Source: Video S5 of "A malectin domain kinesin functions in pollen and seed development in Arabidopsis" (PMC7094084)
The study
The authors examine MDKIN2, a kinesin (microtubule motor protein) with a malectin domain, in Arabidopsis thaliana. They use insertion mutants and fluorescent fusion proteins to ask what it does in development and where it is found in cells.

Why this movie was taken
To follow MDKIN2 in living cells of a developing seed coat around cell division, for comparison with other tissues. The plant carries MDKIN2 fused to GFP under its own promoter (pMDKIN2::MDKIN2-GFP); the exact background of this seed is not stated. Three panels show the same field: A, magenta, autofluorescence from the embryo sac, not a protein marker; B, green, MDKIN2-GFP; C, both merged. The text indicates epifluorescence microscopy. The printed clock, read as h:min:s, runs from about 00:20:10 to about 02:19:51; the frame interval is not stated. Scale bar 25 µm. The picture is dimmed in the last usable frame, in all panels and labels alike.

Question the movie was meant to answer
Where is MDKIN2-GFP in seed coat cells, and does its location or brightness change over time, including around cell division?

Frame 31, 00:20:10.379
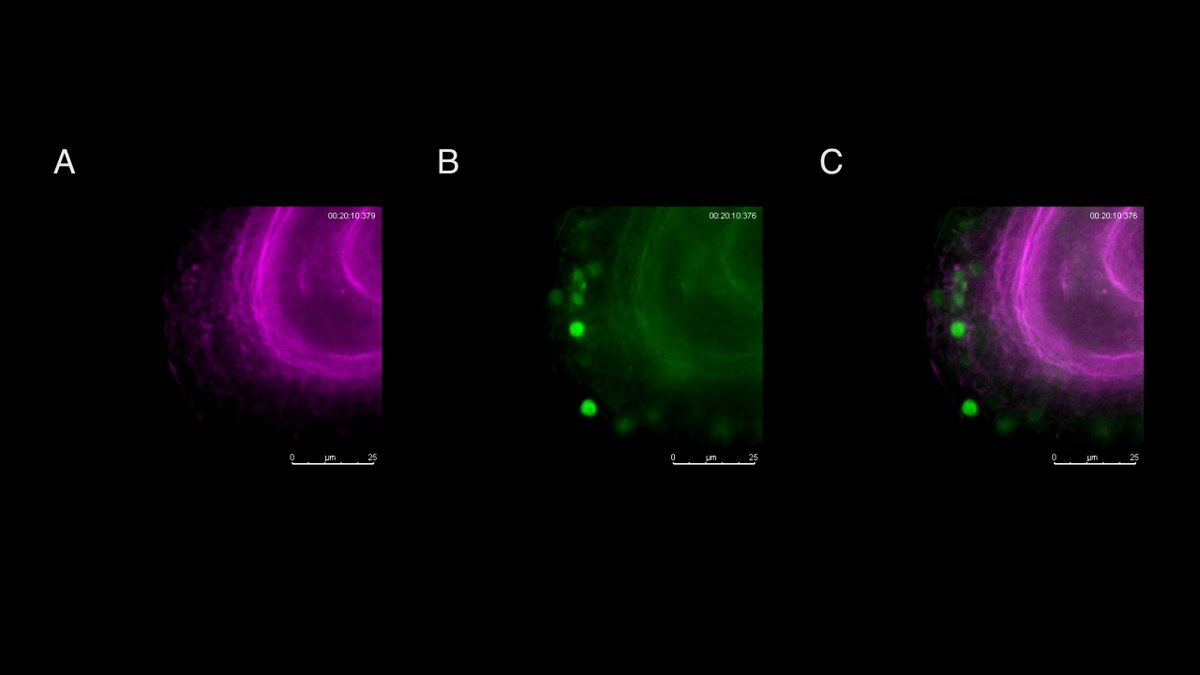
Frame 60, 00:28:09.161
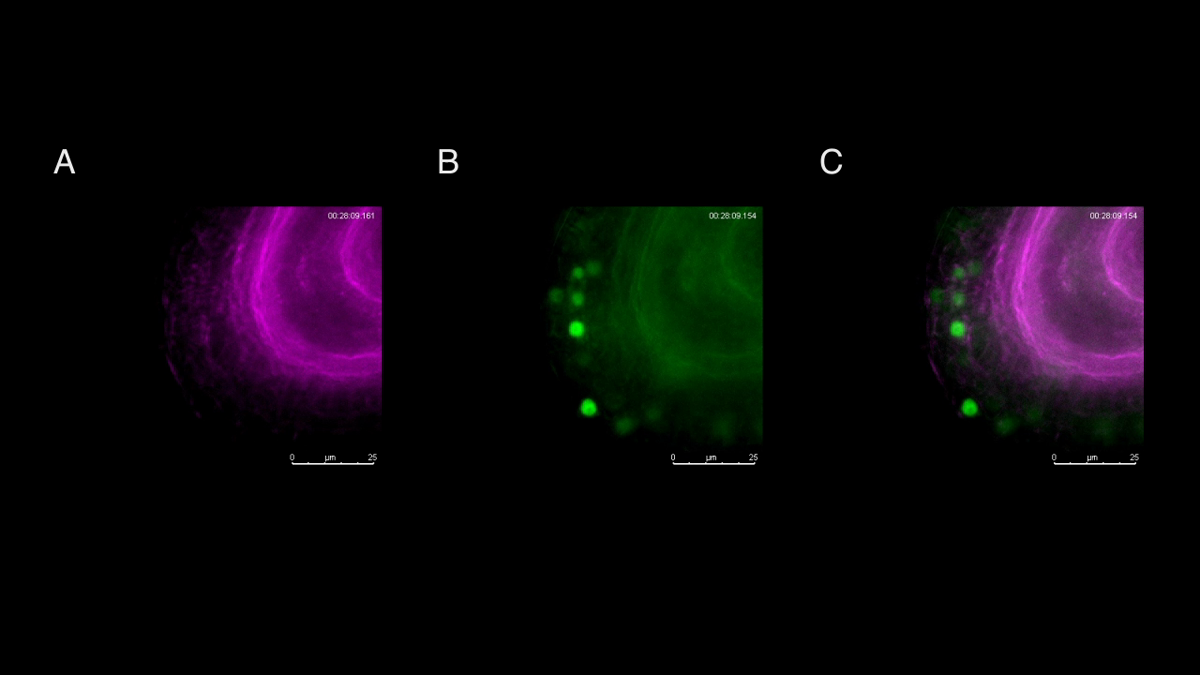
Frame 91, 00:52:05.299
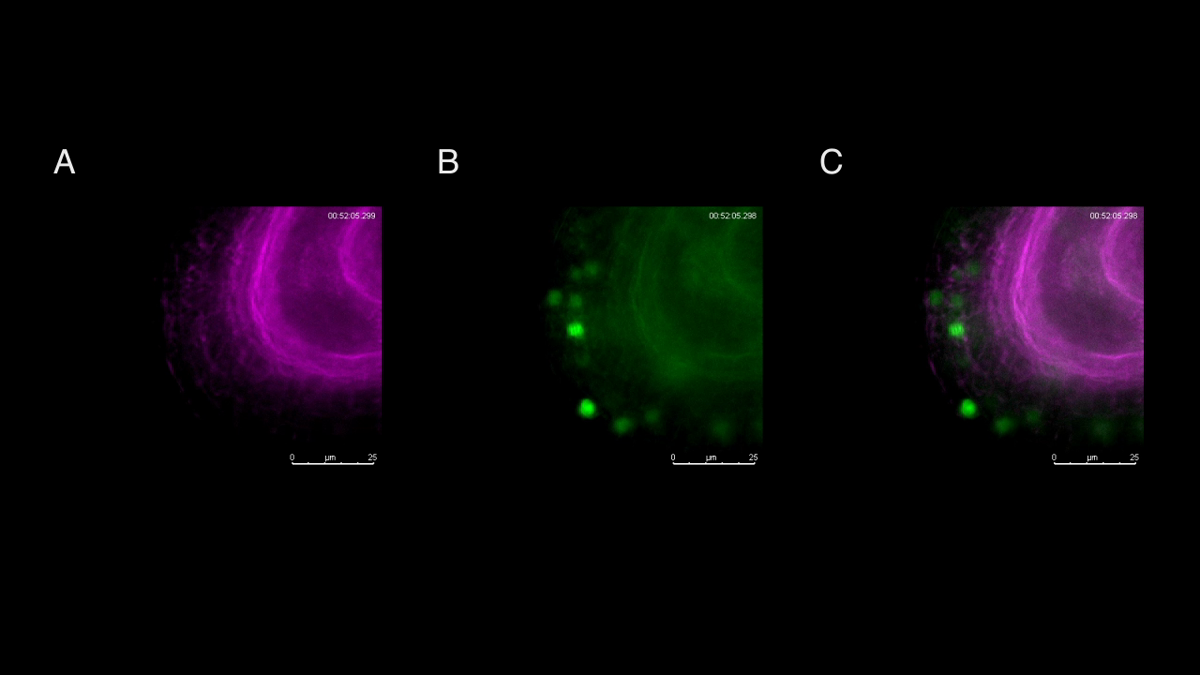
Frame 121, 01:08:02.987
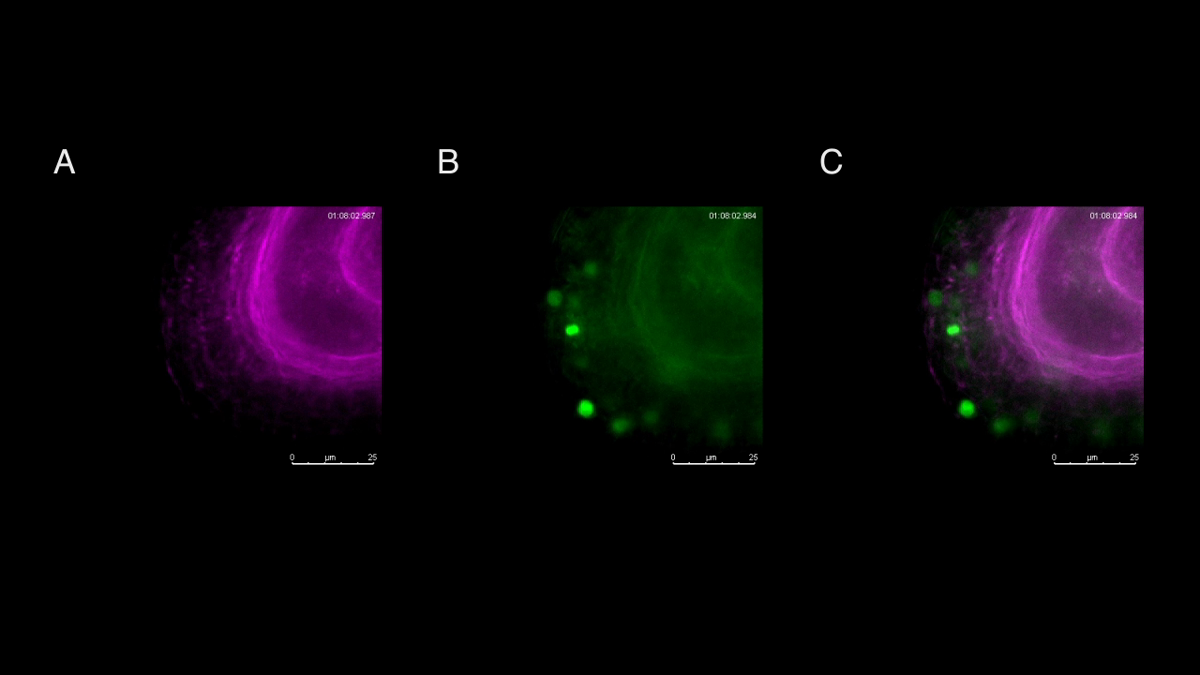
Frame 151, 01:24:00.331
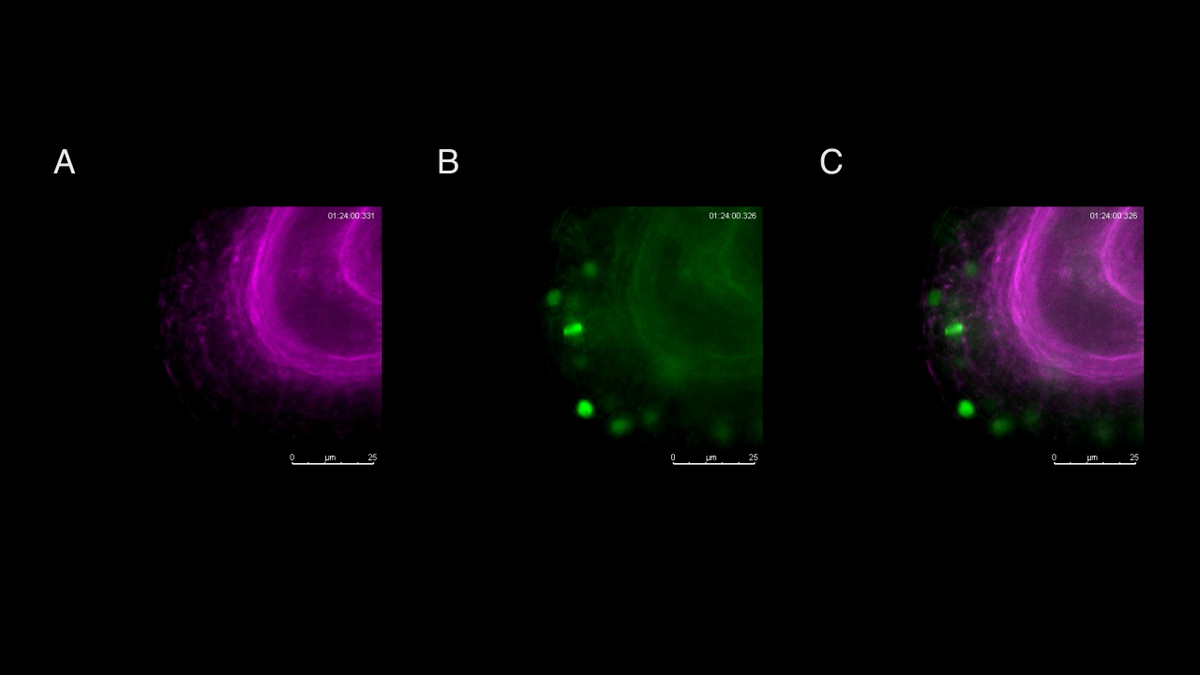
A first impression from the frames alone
Late midzone MDKIN2 lies toward the embryo-sac side in both apparent divisions. Seen: at 0:20 the sharp spot between the presumed daughters sits slightly to the embryo-sac side. In the followed cell the embryo-sac end of the bar is brightest at 1:24, and the stronger edge remnant at 1:40 is on the same side. Established: phragmoplasts in vacuolated plant cells can expand unequally, anchoring on one side and finishing on the other. Inference: outer seed coat cells may finish cytokinesis in a polarised way relative to the seed axis, with the inner periclinal side last or richest in MDKIN2. Two cells are too few to exclude chance, a tilted plate in widefield, or light from the inner tissue adding to that end.

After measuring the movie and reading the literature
No shared inner bias in two dividing cells
In one of two dividing seed coat cells the last of a motor protein at the new wall sat on the side facing the embryo sac, but in the other the sharpest late spot ended on the opposite side, so the movie does not show that these cells finish dividing in a fixed direction.

Do seed coat cells finish dividing in a fixed direction, with the last MDKIN2 facing the embryo sac? The decisive tests (3D stacks, a cell-plate or tubulin marker, many cells) cannot be run on this movie, and the test that can be run, following both cells to the end, goes against the claim: 1 of 2 cells ends with an inner remnant.

The upper cell is already dividing in the fade-in, which the first reader did not use. Its midzone is then a bar with two bright ends, balanced or slightly stronger outside (net inner/outer 0.90 and 0.91). At 0:20 only an inner spot remains, about 2 um off the line between the daughters (ratio 3.26, unsaturated). By 0:28 it is gone. This part of the report is right, at one time point. A caution: the image follows a 12-minute gap over which four nuclei just above dim by about 40-50% together while others change little, so a focus change may have contributed.

The second cell does not agree. At 1:24 its inner end looks brighter, but tissue glow is four times stronger on that side; the corrected ratio is 1.09. At 1:32-1:40 there is a real inner excess (1.15-1.45), by then partly merged with reforming nuclei. At 1:48 the last distinct end spot is on the OUTER side in 15 of 15 filter settings (median inner/outer 0.51). The first reader stopped one time point too early. At 1:56 the ends are even. Against this: the uncorrected inner position stays brighter at 1:48 (115 against 93), the outer spot is small, and nuclei may hide an inner residue.

The best-supported account is ordinary. The paper describes a plate that becomes an expanding ring. From the side a ring looks like two spots. In Arabidopsis roots the plate does not attach to the parent wall all round at once, leaving a discontinuous phragmoplast on the unattached side; asymmetric contact is also described in Col-0. The paper's own figures picture one-sided remnants in embryos and a root time-lapse and a late seed coat cell with both spots. That the spots here are ring edges, and why one outlasts the other, is inference.

None of three other movies opened tests direction: S1 is preprophase, S4 anaphase, S6 petal. What is left is a one-sided late remnant in a single seed coat cell, a known feature of plant cytokinesis. A weak bias is not excluded by two cells, but nothing here supports it.

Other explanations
1. Consistent polar cytokinesis, inner side last or richest (about 6%). For: cell 1 at 0:20; cell 2 at 1:32-1:40 (1.15-1.45). Against: cell 2 reverses at 1:48 in 15/15 filter settings; cell 1 has no inner excess at the two earlier times; even two agreeing cells would occur by chance half the time.
2. Focus or tilt change removes one end (compatible with the main account; may contribute to cell 1). For: over the same 12 min gap four nuclei just above cell 1 dim together by about 40-50% (46.0 to 25.3, 36.7 to 17.7, 39.6 to 18.8, 21.4 to 13.2). Against: nearby references change little (48.5 to 43.7; 60.3 to 59.0) and the daughters brighten. Real protein removal could give the same drop. Cannot be settled without z-stacks.
3. Light from the inner tissue adds to the inner end. Explains most of the impression at 1:24 in cell 2 (background 52 vs 13; net 1.09). Does not explain cell 1 at 0:20 (24 vs 15; net 106 vs 33).
4. Saturation: affects cell 2 around 1:08-1:24, not the late spots.
5. MDKIN2 loaded unequally on an even phragmoplast: untested, no second marker.

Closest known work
Nearest: PMC10355833 (opened, passages): in Arabidopsis root meristem cells attachment of the cell plate is not synchronous along its rim, and unilateral attachment leaves a discontinuous phragmoplast on the unattached side. Same: one-sided late midzone. Differs: root, 3D, other markers, no seed axis.
PMC5443160 (opened, passages): in Col-0 the phragmoplast sometimes reaches the parent wall asymmetrically while the other edge continues.
PMC7094084 (source, opened): MDKIN2 ring; one-sided remnants pictured in embryo and root.
PMC5687734, PMC2330050 (not opened; search openings only): outer integument layers and growth; nothing on cytokinesis polarity in the openings. An older paper on polarised cytokinesis in vacuolated Arabidopsis cells is known to me but was not returned by my searches.
Left as new: only that one seed coat cell shows a one-sided MDKIN2 remnant; no directional rule.

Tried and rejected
Inner-tissue glow as sole cause: rejected for cell 1 by side-specific background. Filter choice as the cause of the 1:48 reversal: rejected, 15/15 settings agree. Saturation of the late spots: rejected, no pixel >=250 in cell 2 from 1:40. Repeated frames as independent evidence: rejected, values identical through the 1:48 block. Phase correlation for drift was uninformative (zero almost everywhere); nuclear tracking gives about 6 px leftward over the movie but only about 0.5 px across the 0:08-0:20 gap. S1, S4, S6 as direction controls: unsuitable. No third resolvable midzone was found in the field.

